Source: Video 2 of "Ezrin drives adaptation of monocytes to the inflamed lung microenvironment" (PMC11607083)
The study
The authors use mice in which the gene for ezrin, a protein that links the actin cytoskeleton to the plasma membrane, is knocked out in monocytes and macrophages (Ezr-KOm). They ask what ezrin does in these cells during the inflammatory response to lipopolysaccharide (LPS) from Pseudomonas aeruginosa, in the lung and in culture.

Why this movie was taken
It is live imaging of primary Ly6C+ bone marrow monocytes from Ezr-KOm mice in response to LPS; a companion movie shows wild-type monocytes under LPS. There is a single panel: brightfield (grey) shows cell morphology and yellow shows an actin stain. Cells were kept at 37 °C. Scale bar 12.4 µm. The printed clock (h:min:s) runs from 0 to about 2 h 41 min over 18 frames, about 9.5 min per frame on average. The supplement instead states 30-minute intervals for 6 h and the methods state hourly imaging, so the exact interval is unsure.

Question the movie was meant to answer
How do the morphology and actin signal of a monocyte lacking ezrin behave over time in LPS?

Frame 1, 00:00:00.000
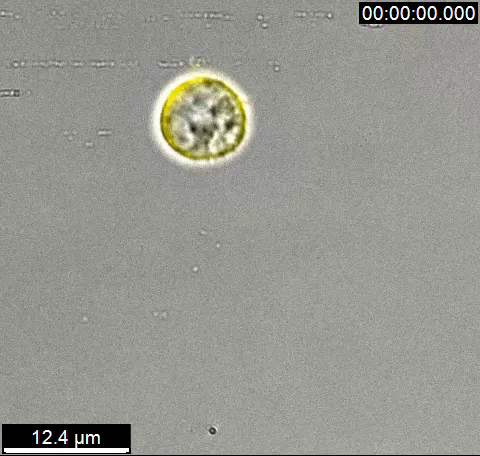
This is a single Ly6C+ bone marrow monocyte, a circulating cell that normally leaves the blood and enters inflamed tissue. Beneath its plasma membrane lies the cortex, a thin actin mesh pulled taut by myosin. Ezrin normally ties that mesh to the membrane by binding PIP2 and membrane proteins at one end and F-actin at the other; this cell lacks it, although moesin, abundant in leukocytes, may cover part of the job. In other work, LPS sensed through TLR4 drives NF-κB and PI3K/Akt signalling and remodels actin, so that monocytes adhere, spread and polarise. The experiment asks whether a monocyte can still make those shape changes without ezrin.

At the start the cell is rounded and unspread, about 8 µm across, with a bright refractile halo that indicates a tall body barely flattened on the substrate. It shows no lamellipodium, uropod or bleb, so the remaining links appear enough to hold the membrane to the cortex at rest. Actin stain follows the cell edge as a continuous rim, thicker and brighter along one side. That asymmetry could be an early cortical polarity, or simply a tilted or unevenly focused cell. The interior is granular, probably from vesicles and the nucleus, with little actin signal.

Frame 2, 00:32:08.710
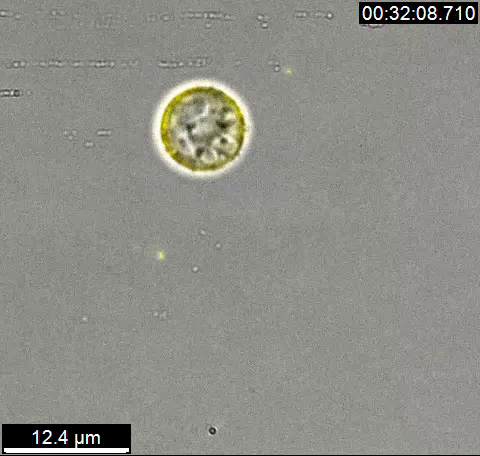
After half an hour in LPS the ezrin-null monocyte is still round and unspread. It keeps its 8 µm width and bright halo and has no lamellipodium, so the cortex still holds it as a near-sphere and any TLR4 signal has not been turned into visible protrusion.

The cortical actin has become more even, but only in part. The bright crescent has lost about a quarter of its signal and slid slightly along the edge, yet it stays on the same side and is still about twice as bright as the weakest arc. A front or rear being built should have sharpened, so this gives no support for developing polarity, though a weak asymmetry persists. The weakest arcs kept their brightness, which argues against bleaching as the main cause. Cortical actin turns over within seconds to minutes in other cells, so filaments could have redistributed, but a small rotation or a focus change would look similar.

The granules now surround a clearer central zone, so the contents have shifted or the cell has turned. The cell also moved about 1 µm while the marks on the substrate stayed put. Without a leading edge, this is probably rocking or rolling on weak adhesions rather than crawling.

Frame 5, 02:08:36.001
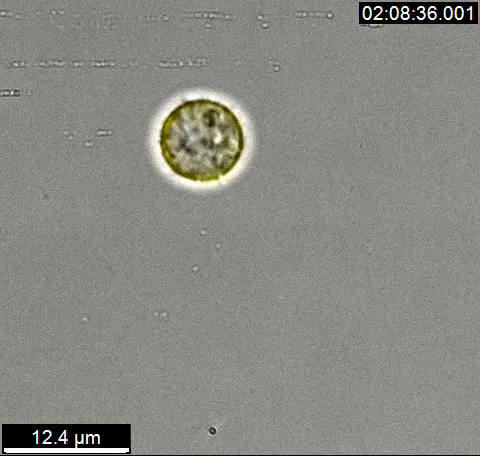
Two hours into LPS, the ezrin-null monocyte still has not spread or polarised. It stays a sphere about 8 µm across with a broad halo and no lamellipodium or uropod, so its cortex still bears tension without ezrin, perhaps through moesin. Images about 32 minutes apart would miss brief ruffles.

Cortical actin did rearrange: the brighter arc on one flank strengthened into a patch by 01:36, and by 02:08 it had faded, leaving the rim more even than at any earlier time. The patch may have been a local burst of polymerisation that was never stabilised into a front, though rotation could also carry it out of view. The weakest parts of the rim hardly changed from the start, so the overall dimming came from loss of the bright arc, not from general bleaching. A tiny projection under 1 µm long shows at another edge at 01:36 and 02:08, possibly a short filopodium, microvillus or tether.

The granules keep rearranging, and the cell shifted another 1 µm or so, consistent with rolling on weak adhesions. Losing ezrin need not explain this inactivity: the wild-type cell in the companion movie is also an unspread, haloed sphere two hours into LPS.

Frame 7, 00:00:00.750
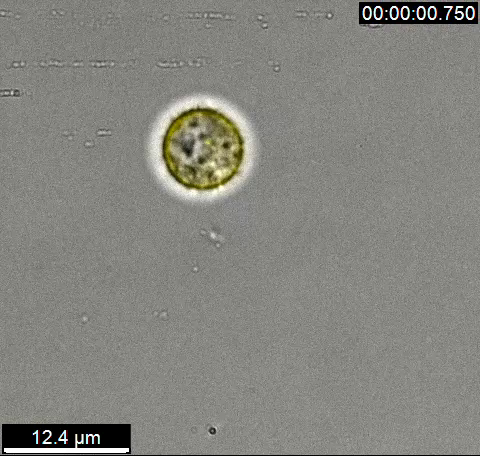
The ezrin-null monocyte is still a sphere about 8 µm across, with no front, rear or flattening after more than 2 h 40 min in LPS. The clock has restarted, but the cell and substrate marks match, so this is most likely a later recording of the same cell after an unknown gap; the wild-type companion's clock restarts at the same points. Images about 32 minutes apart fit the supplement's 30-minute interval better than the 9.5-minute average.

The cortical actin remains a complete, fairly even rim. Its fall has stopped: the signal is slightly above its 02:08 level but still about a quarter below the start, so there is no clear recovery yet. More diffuse signal, with one small bright spot, lies over the interior. That could be actin in the cortex above or below the focal plane, or a slight focus change, which the wider halo also suggests.

A dark, vacuole-like body, prominent through 02:40, has given way to smaller dark spots, and the cell has shifted nearly 1 µm without a lamellipodium. Rotation on weak adhesions explains both, though vesicle traffic may also contribute.

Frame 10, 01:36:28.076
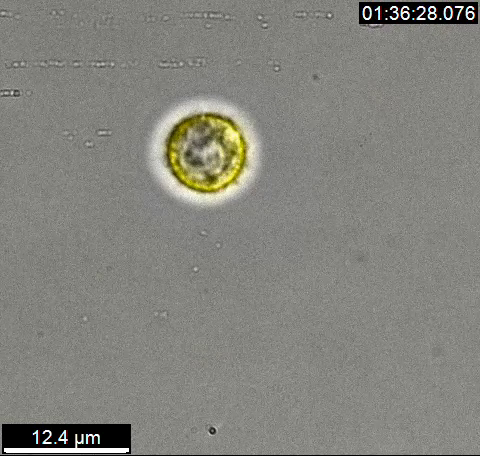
The ezrin-null monocyte is concentrating actin signal at its cortex while still failing to spread, at least 4 h into LPS if the recordings are consecutive. The rim has brightened and thickened step by step since the restart, first along one side and then around most of the circumference, leaving a granular, actin-poor centre that is probably the nuclear region. More cortical F-actin would stiffen the cell without producing a front, but gradual dye uptake or a focus change could look the same. Bleaching is clearly not dominating.

A bright patch persists on one flank at 01:04 and 01:36, longer-lived than the earlier one. It is whitish, so it may partly be a refractile vesicle, and no lamellipodium grows from it. Only submicron bumps roughen the edge.

The dark internal material stays on roughly the same side, and the cell shifts only about 0.5 µm, back and forth. That weakens my rolling explanation for this interval; slow internal rearrangement with slight rocking fits better.

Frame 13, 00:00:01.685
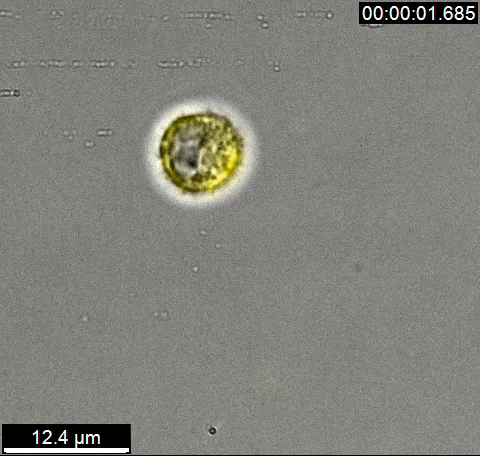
The ezrin-null monocyte has become internally lopsided while staying unspread, at least 5 h 20 min into LPS if the recordings are consecutive. The actin-poor, dark region, probably the nucleus, now sits against one side. Granular actin signal fills the opposite half, up to a thick, bright arc of cortex. Speckles appeared on that side by 02:08 and grew through 02:40, while the strongest cortical arc shifted around the edge. Across the clock restart the contrast sharpened partly by loss: the rim as a whole dimmed by about 15%, so the remaining bright arc stands out.

The layout could be an early front-rear axis, but the cell shifted about 1 µm across the restart, so it may simply have rotated to show an off-centre nucleus. The wild-type cell in the companion movie has a similar dark region on one side and granules on the other at the same clock time, so this arrangement is probably ordinary for these monocytes. The speckles could be actin around vesicles, small folds in the cortex above or below focus, or dye taken up into granules.

The cell is still about 8 µm across and haloed, with a slightly angular, bumpy edge. No lamellipodium extends from the actin-rich side, so any polarity has not produced spreading. The whitish flank patch faded by 02:08, so it was not a lasting front.

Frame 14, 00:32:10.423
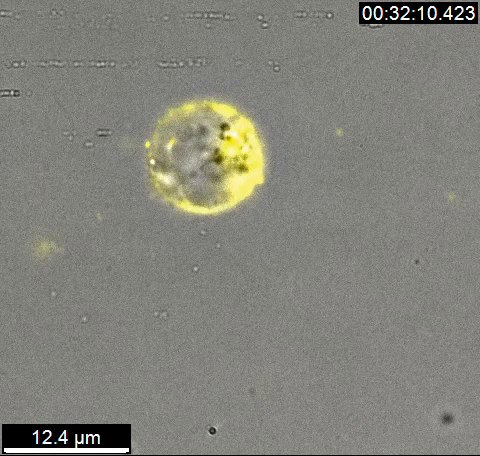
The ezrin-null monocyte has abruptly ended hours of staying compact: within one 32-minute interval it widened from about 8 to 11 µm, almost doubling its footprint, and lost its bright halo. Substrate marks stay equally sharp, so refocusing alone is unlikely. The edge expanded on all sides, somewhat more toward the actin-rich side, where signal now fills a broad, bright crescent around dark vacuole-like bodies; total stain over the cell rose by roughly 70%. The actin-poor region, probably nuclear, remains opposite, which favours a real internal asymmetry over rotation.

One reading is late, nearly isotropic spreading, with new F-actin concentrated on one side. But the smooth, circular outline, pale interior and lost refractility also fit swelling of a dying cell, and a leaky membrane could let in more stain. If still spherical, its volume would have risen nearly threefold, well beyond the 30–50% measured in pyroptotic macrophages before rupture (PMC6294780), so some flattening is likely or the death is of another kind. A few stained specks lie nearby, but similar specks drifted through earlier, so they need not be fragments of this cell. The wild-type cell at the same clock time is still compact and haloed. Renewed protrusion or retraction would favour a living cell.

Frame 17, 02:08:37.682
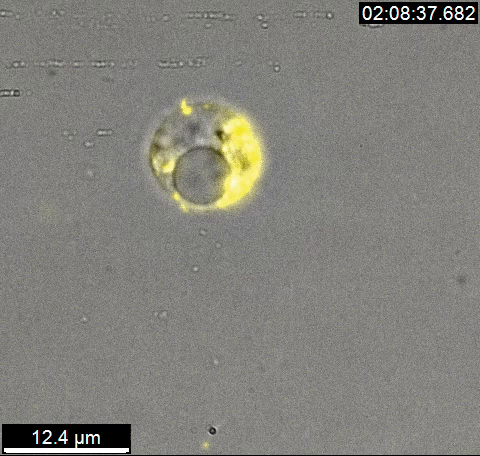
The ezrin-null monocyte now looks more like a swollen, dying cell than one that spread late. It stays about 11 µm wide and nearly circular, with no lamellipodium and no retraction beyond a very slight narrowing. This weakens my late-spreading reading.

By 01:04 a smooth, sharply bounded, stain-poor body about 5.5 µm across had appeared, and it then held its place and size. It could be a rounded nucleus: in pyroptotic macrophages the nucleus rounds up as the membrane fails, although there it also condenses (PMC6294780). It could equally be a fluid-filled vacuole, which a living cell could also form; without a DNA or membrane-integrity dye I cannot tell.

The actin signal has become still more one-sided, mainly by loss. The continuous rim thinned and broke into scattered bright spots, while the dense mass already present on the opposite flank held on and presses against the body. Total stain fell by about a fifth, so this looks more like cortical actin being lost and a remnant persisting than new actin building a leading edge. Between 01:36 and 02:08 the main contents barely moved, so activity seems to be stopping; only small features changed, as one rim spot stretched out past the edge and new specks appeared beside the round body.

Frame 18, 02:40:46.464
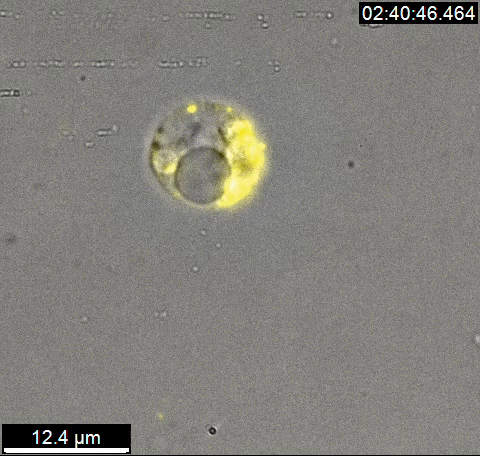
The ezrin-null monocyte has settled into its swollen state: over this last interval it neither spreads, retracts nor breaks up, staying about 11 µm wide with the smooth, stain-poor body unchanged at about 5.5 µm. Neither renewed protrusion nor retraction has come, so a dying or dead cell remains the better reading, though a living, inactive cell with a large vacuole is not excluded.

Only small-scale changes continue. The elongated spot on the actin-poor edge has become a compact dot just inside the outline, and the specks beside the round body have faded, so the remaining rim signal is still fragmenting or being lost. A vesicle-like compartment about 2 µm wide remains on that flank. The dense mass persists with one submicron bump, too small to call protrusion. Such shifts could be passive.

Across the movie this cell never polarised, but neither did the wild-type cell in the companion movie, which stays a haloed sphere to the end. The swelling is the clear difference between the two, and with one cell of each genotype it cannot be assigned to ezrin loss.

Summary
In other work, LPS acts through TLR4 to remodel monocyte actin, and ezrin supports PI3K/Akt signalling in LPS-treated macrophages (PMC5589856); ezrin links actin to the membrane, and moesin may partly substitute. This ezrin-null Ly6C+ monocyte stayed round, about 8 µm wide, throughout the first two recordings. Cortical actin remained active: a bright arc strengthened and faded in the first (01:36–02:08), and the rim brightened by about half in the second (by 01:36). The cell drifted about 3 µm without a lamellipodium, probably on weak adhesions. Actin signal then became lopsided, most clearly at the start of the third recording. By 00:32 there, the cell had widened to about 11 µm and lost its halo. A smooth 5.5 µm stain-poor body appeared by 01:04, the rim broke up, and a dense mass persisted on one flank to 02:40 while total stain fell. Swelling during death best explains this, though it is unproven. The clock restarts twice, so the three recordings cover about 8 h plus unknown gaps, if consecutive.

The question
The movie answers the descriptive question partly. The ezrin-null monocyte did not polarise or extend a lamellipodium in LPS, while its cortical actin still rearranged and strengthened (first recording 00:00 and 02:08; second 01:36). It later enlarged and its actin signal became one-sided (third 00:32 and 02:40), but that looks more like swelling than productive spreading. The wild-type companion changes the reading: that cell, about 9.7 µm wide, also stayed an unspread, haloed sphere in all three recordings, and its rim stain climbed about fivefold from a much fainter start, mostly in the third. Staying round is therefore not specific to ezrin loss. What differs is the brighter early rim and the late swelling, in one cell of each genotype, with no untreated control. Brief ruffles could be missed between images 32 minutes apart, and stain brightness cannot separate F-actin gain from dye uptake. In other work, macrophages lacking all three ERM proteins still spread and keep normal cortex mechanics (PMC11535515).

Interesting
First, the ezrin-null cell enlarged within one 32-minute interval and lost refractility, and the wild-type cell did not. Lytic death is likely (moderate confidence), perhaps pyroptosis or imaging damage, although a near-threefold volume rise would exceed the 30–50% measured in pyroptotic macrophages (PMC6294780). Adding a membrane-impermeant DNA dye, with caspase-1/11 or gasdermin D inhibition and unilluminated controls, in many cells of both genotypes, would test this.

Second, a sharply bounded, stain-poor sphere appeared after the enlargement and then stayed constant. It could be a rounded nucleus or a fluid-filled vacuole (low confidence either way). A live nuclear dye with a fluid-phase dextran or a lysosomal marker would distinguish them.

Third, actin signal rose around the cortex before the ezrin-null cell enlarged, but a rising rim and an off-centre dark region facing granules also appear in the wild-type cell, which survived. Neither therefore predicts failure, and slow dye uptake becomes more likely. The wild-type edge also carries a more obvious fringe of short spikes, which could reflect fewer or shorter microvilli without ezrin (low confidence). A genetically encoded F-actin reporter beside a membrane marker, imaged every few seconds to minutes in 3D, with ezrin re-expression, would show whether filaments and microvilli really differ.

